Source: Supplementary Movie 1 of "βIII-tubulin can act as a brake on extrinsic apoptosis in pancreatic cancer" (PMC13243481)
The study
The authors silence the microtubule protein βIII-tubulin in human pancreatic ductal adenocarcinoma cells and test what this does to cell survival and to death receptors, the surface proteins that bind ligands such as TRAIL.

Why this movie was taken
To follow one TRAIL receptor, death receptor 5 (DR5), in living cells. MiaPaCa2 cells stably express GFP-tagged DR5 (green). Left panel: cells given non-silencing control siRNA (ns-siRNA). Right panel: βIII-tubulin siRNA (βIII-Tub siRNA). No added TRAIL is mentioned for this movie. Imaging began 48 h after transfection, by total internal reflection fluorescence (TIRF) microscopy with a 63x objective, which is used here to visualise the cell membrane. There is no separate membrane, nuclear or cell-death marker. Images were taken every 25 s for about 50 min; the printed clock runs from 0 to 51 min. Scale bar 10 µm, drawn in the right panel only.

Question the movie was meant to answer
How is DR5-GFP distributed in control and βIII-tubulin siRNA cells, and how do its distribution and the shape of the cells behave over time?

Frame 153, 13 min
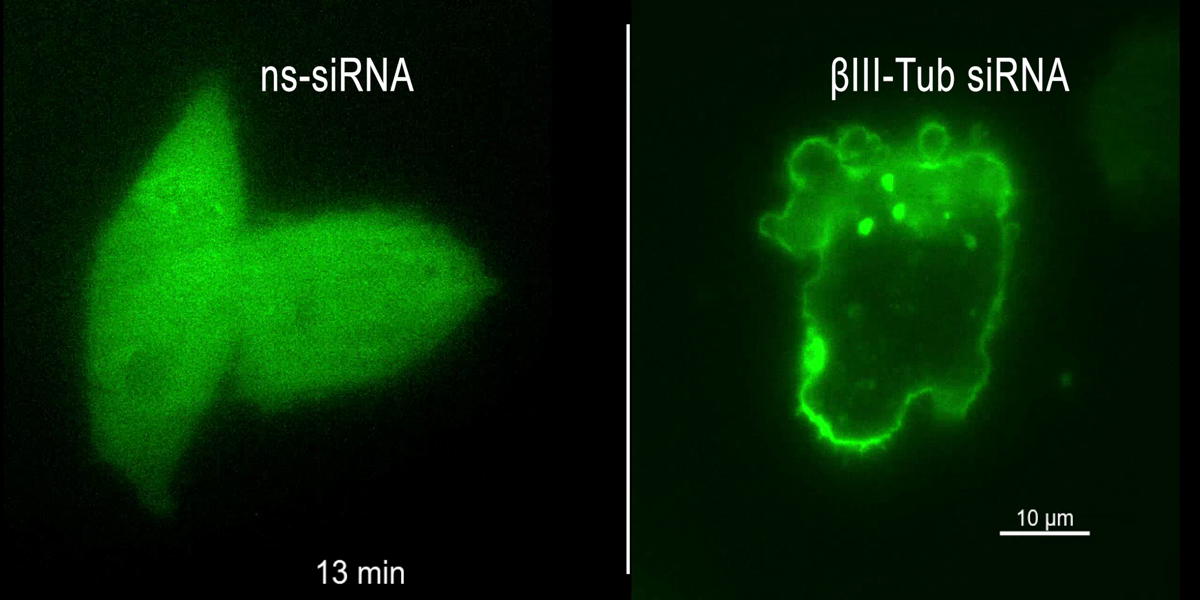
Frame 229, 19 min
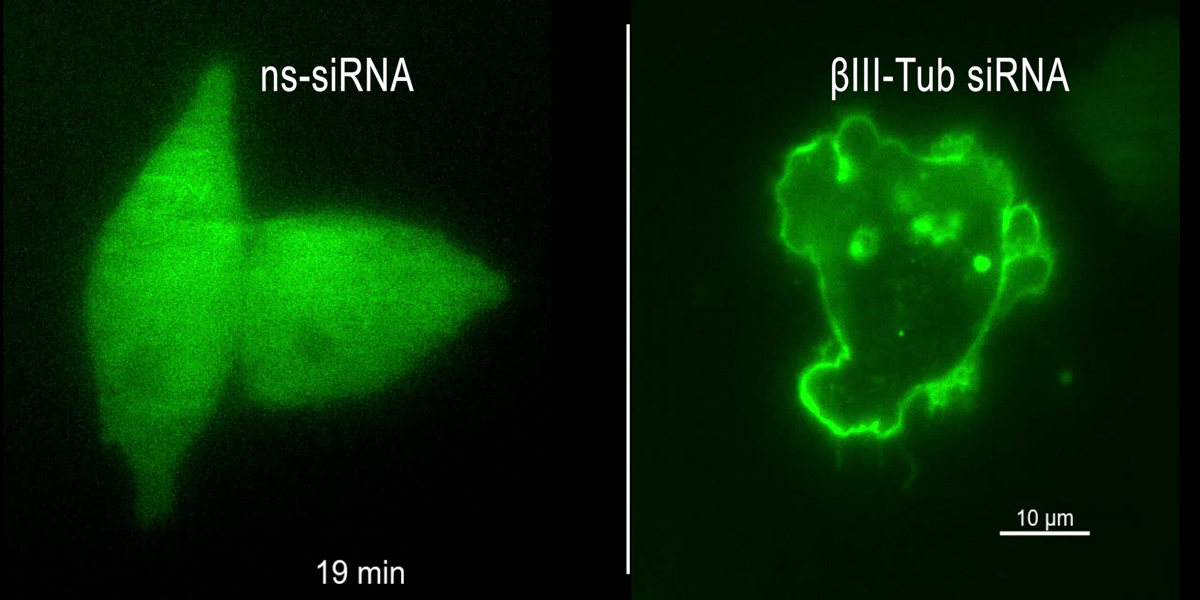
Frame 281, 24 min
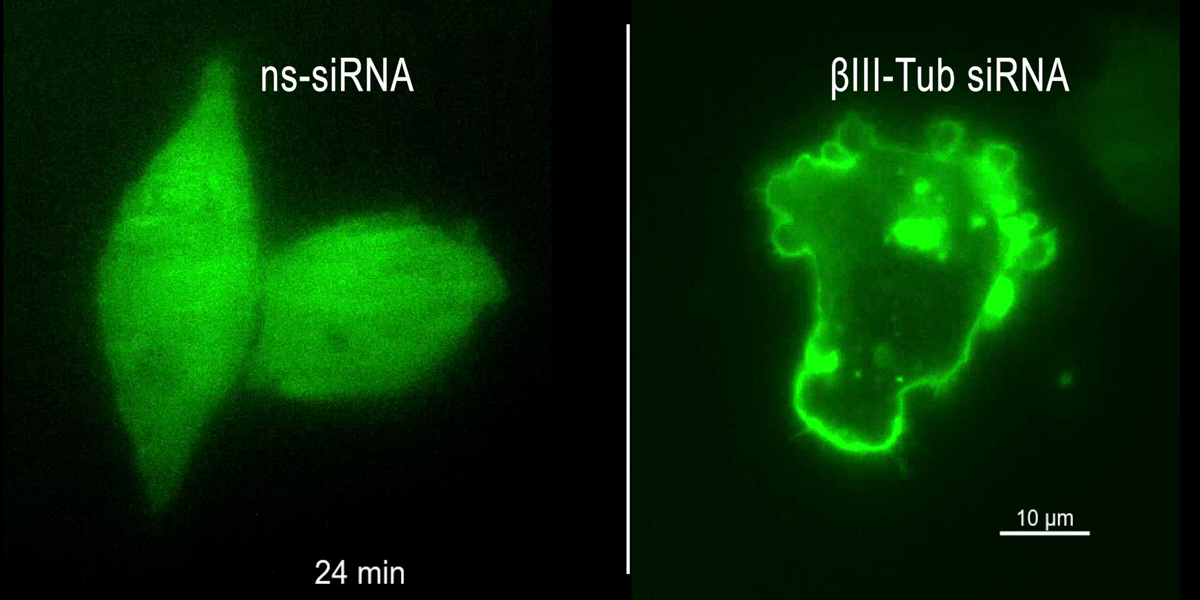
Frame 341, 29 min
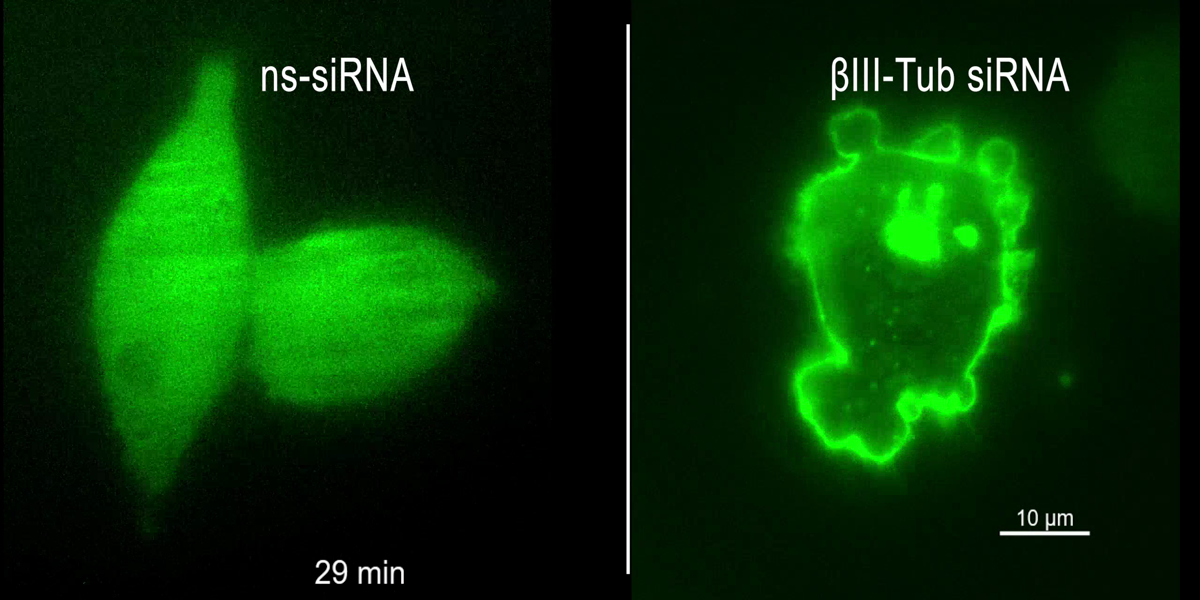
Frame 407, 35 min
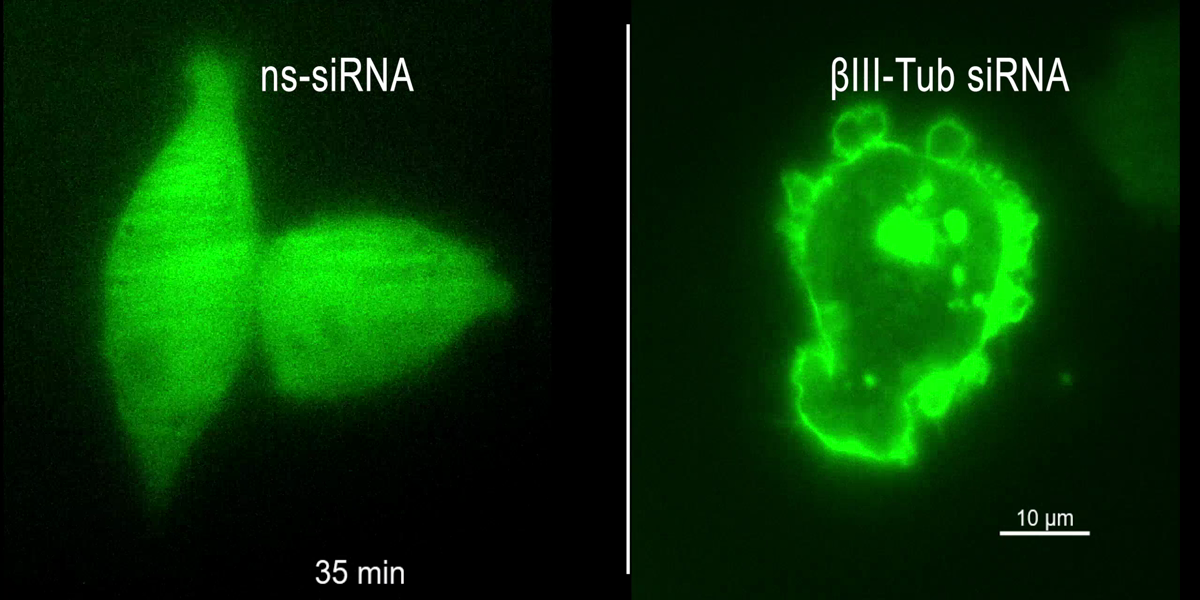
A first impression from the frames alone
DR5-lined rings about 2 µm wide inside the cell may be macropinosomes formed at the blebbing edge. Frames: a clear hollow ring lies behind the upper margin at 14 min, a fainter ring near the mass at 20 min, and another behind the opposite flank at 30 min. All lie inside the outline, and the 14 and 30 min rings are near margins that have been folding or blebbing. Established knowledge: MiaPaCa2 cells carry mutant KRAS and are known for macropinocytosis, and macropinosomes can be micrometre-sized. Inference: collapsing blebs and folds may enclose fluid and take surface DR5 in bulk, a removal route the notes do not name. A bleb lying under or over the cell would also look like a ring.

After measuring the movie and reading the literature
Death-receptor-lined rings inside one blebbing cancer cell
In one blebbing cancer cell, two sharp hollow rings about 1.7-1.8 µm wide, carrying the death receptor DR5, each appear in a single image out of 120; they look like hollow vesicles, but whether they formed from the blebbing edge could not be tested.

The movie cannot test the key step. No fluid dye, organelle marker or depth is recorded, so whether the rings are closed, what they contain and where they came from remain open.

What is seen is narrower than first described: two secure rings of the three named, in 2 of 120 acquisitions, in one cell. At 14 min a complete rim 1.81 µm across surrounds a darker hole (220 against 166, background 134). At 30 min another measures 1.69 µm (197 against 158, background 121). Both rims are even all round. The ring at 20 min is faint and not secure. Of the 48 strongest ring-like shapes inspected among 192 interior candidates, nearly all were blebs or folds at the margin; only these two were sharp and isolated.

The best reading is a hollow DR5-lined vesicle crossing the imaged layer, about 70% likely. A model shell of about 1.8 µm gives a similar ring, though the observed holes are somewhat darker than the model's; a solid cluster out of focus does not give one, with or without aberration. The later ring follows a bright disc seen about 1 µm away 25 s earlier and is gone 25 s later; that these are one object is inferred. A surface bleb seen end-on remains possible.

The macropinosome idea is not supported by these pixels. In neither ring was a cup, a closing fold or an inward path caught. The later ring lies about 5 µm from the contour by eye and its possible path runs slightly toward the edge. Other vacuoles fit as well: chloroquine puts DR5 on membrane-enclosed rings in colon cancer cells, the nearest known result, and DR5 is taken up without ligand. MIA PaCa-2 macropinocytosis and bleb-derived macropinosomes in infected endothelium make the idea plausible only.

The paper's text and the figures opened (4, 5, Supplementary 5) do not report rings; the figure of this cell arrows filled spots and skips these times. One caution is worth keeping, as inference: micrometre rings and a hollow outline are hard to square with a layer under 150 nm, so some DR5 signal in this cell may be internal. It should not be widened to the paper's clusters: in the window counted, filled objects were sighted 104 times against one secure ring, although 90 were clipped by the display. Movie 2 shows no clear rings, and the control is imaged as a footprint, so dependence on silencing is untested.

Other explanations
Shares sum to 100% with the best explanation, whose 70% is items 1 and 2.
1. Macropinosome, about 20% (about 10% for one made by a collapsing bleb or fold). For: size; MIA PaCa-2 take up dextran in an EIPA-sensitive way; retracting blebs form macropinosomes in a viral model. Against: 0 of 2 rings show a cup, a fold closing or an inward track; ring 1 has no visible precursor at k33; the candidate path of ring 3 (k69-k71) runs slightly toward the left margin.
2. Endolysosome, autophagosome or other DR5-bearing vacuole, about 50%. For: DR5 on membrane-enclosed rings after chloroquine; ligand-independent DR5 endocytosis. Against: no marker here.
3. Bleb or invagination of the upper or lower surface seen end-on, about 22%. For: marginal blebs look alike (k20, k50, k54), and no depth is recorded. Against: both rings are isolated and, by eye, smaller than most blebs; some marginal blebs persist over many acquisitions (k44-k50), the rings for one.
4. Defocused solid cluster, about 5%. Against: models in checks. For: scalar models only.
5. Noise, compression or clipping, about 3%. Clipping fills holes rather than making them.

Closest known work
Nearest: PMC5295431 (opened): chloroquine gives DR5 in 'membrane-enclosed ring forming structures', with cytoplasmic DR5 partly overlapping LysoTracker and LC3, in HCT116. Same: DR5 on intracellular rings. Differs: drug, cell line, endogenous immunostaining rather than live DR5-GFP.
PMC8514705 (opened): spontaneous DR4/DR5 endocytosis without ligand; no micrometre rings in the passages read.
PMC3009604 (opened): retracting blebs form macropinosomes in KSHV-infected endothelium; no DR5 in the passages read.
PMC5295440 (opened): macropinocytosis in MIA PaCa-2; no DR5 in the passages read.
PMC8738721 (opened): cytosolic TRAIL-R2 platforms after proteasome inhibition; not hollow vesicles in the passages read.
PMC4636388 (search abstract only): GFP-MARCO enters CHO cells by ruffling and large macropinocytic vesicles.
Left as new: only that two such rings are seen live, for DR5-GFP, in one blebbing βIII-tubulin siRNA cell without added TRAIL mentioned. Searches on death receptors with macropinocytosis found no direct report; that is not proof of absence.

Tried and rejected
Control panel: weak detector hits (9 above 10, maximum 17.6), but those cells are imaged as a uniform footprint, so absence there says nothing about silencing. Disc-versus-ring intensity conservation: k70 20,963 (60 saturated pixels) and k71 29,529, not interpretable because of clipping. Automatic edge distances rejected, since the mask includes halo and blebs. The broad claim that the paper's clusters are vesicles: narrowed after 104 filled sightings against one secure ring. Checks returned nothing and were rerun as 18 and 33. Scale-bar text gave false hits, excluded in a check. Movie 2 hits rejected as rings.

